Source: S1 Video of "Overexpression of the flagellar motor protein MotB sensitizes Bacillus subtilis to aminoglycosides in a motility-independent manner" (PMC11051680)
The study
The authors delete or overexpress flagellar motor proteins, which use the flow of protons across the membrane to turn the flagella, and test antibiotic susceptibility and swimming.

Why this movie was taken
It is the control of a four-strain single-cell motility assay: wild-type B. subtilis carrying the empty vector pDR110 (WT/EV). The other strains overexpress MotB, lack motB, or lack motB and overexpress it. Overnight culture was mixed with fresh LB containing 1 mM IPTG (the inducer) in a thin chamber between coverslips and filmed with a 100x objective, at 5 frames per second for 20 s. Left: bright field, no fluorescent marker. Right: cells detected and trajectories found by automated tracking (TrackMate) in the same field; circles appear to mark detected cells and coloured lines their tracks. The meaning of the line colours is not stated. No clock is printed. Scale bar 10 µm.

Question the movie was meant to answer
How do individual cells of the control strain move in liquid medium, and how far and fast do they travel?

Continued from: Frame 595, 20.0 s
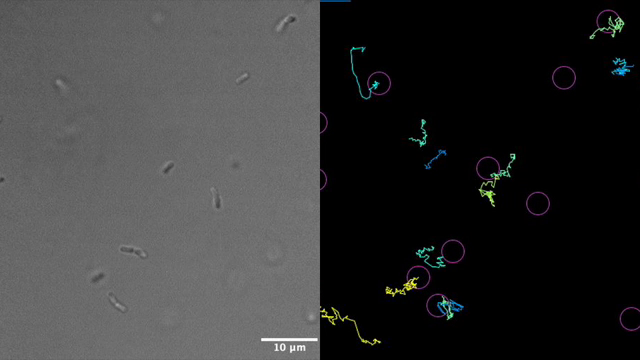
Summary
*B. subtilis* swims when proton-driven MotA/MotB stators turn flagella that bundle and push the cell. These control rods mostly turned, tipped through depth and jostled in place.

Two cells rotated persistently. The short lower-left rod turned almost three times in one sense by 5.9 s, mostly rocked from about 8 to 14 s, then turned almost three times again in the same sense by 20.0 s. The middle rod made about two and three-quarter turns in one sense from 10.3 to 19.2 s, with one brief back-swing at about 11.6 s. Its centre moved about 10 µm between 13.7 and 20.0 s, so it was not tethered.

A few cells travelled slowly. The small lower-right cell moved about 8 µm by 3.8 s, turned round, then covered about 15 µm from 6.7 s until it left at 13.4 s. A cell that parted from its companion at 8.5 s moved about 6 µm inward by 10.3 s, paused, followed the long upper-left track at up to 4-5 µm/s (12.7-14.9 s), made a U-bend and stopped by 17.8 s. The long lower-left rod slid about 9 µm, end-first, at about 1 µm/s. Linked pairs repeatedly bent and straightened.

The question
The movie answers it partly. Most cells moved no farther than thermal motion could carry them, and the few travellers ran at about 1-5 µm/s, far below the 15-25 µm/s of other work (PMC9069135). In the matching movie of the motB-deletion strain, tracked cells moved at most about 4 µm in 4 s, against 11 µm here, and turned at most about 135° net in 2 s, against about 430°. The control therefore does show motor-driven movement, carried by few cells. I saw no fast run, but 5 frames per second, the thin focal plane and drawn tracks that miss two of the main travellers could hide some. One field per strain cannot measure MotB's effect.

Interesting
1. Rods turn persistently with little travel (short rod 0-5.9 and 14-20 s; middle rod 10.3-19.2 s). Motors may work while thrust is poorly directed. I am fairly sure of the torque, because the sense persists and the deletion strain lacks such turning, but not of why thrust fails. Filming at 50 frames per second or more with labelled flagella, alongside a *hag* mutant (no filaments), would test it. *B. subtilis* can also carry sodium-driven MotP/MotS stators (PMC7595845), so a strain lacking both is the cleaner zero.

2. Travel is slow and differs between neighbours. Cells may vary in flagellar expression, or carry low proton motive force after overnight growth. My confidence is low, since local flow could move some cells. A flagellin-promoter reporter, a membrane-potential dye, tracer beads and comparison with exponential-phase cells would separate these.

3. Linked pairs flex at their junction (bent at 13.7 s, straighter at 20.0 s). Sisters probably remain joined by a flexible septum, which could hinder propulsion, though the upper-left pair parted and one of its cells swam off. I am fairly sure of the bending, but not of its cause or effect. Membrane dye would show the septum; comparing speeds of single and paired cells, and of strains with altered autolysins, would test the effect.

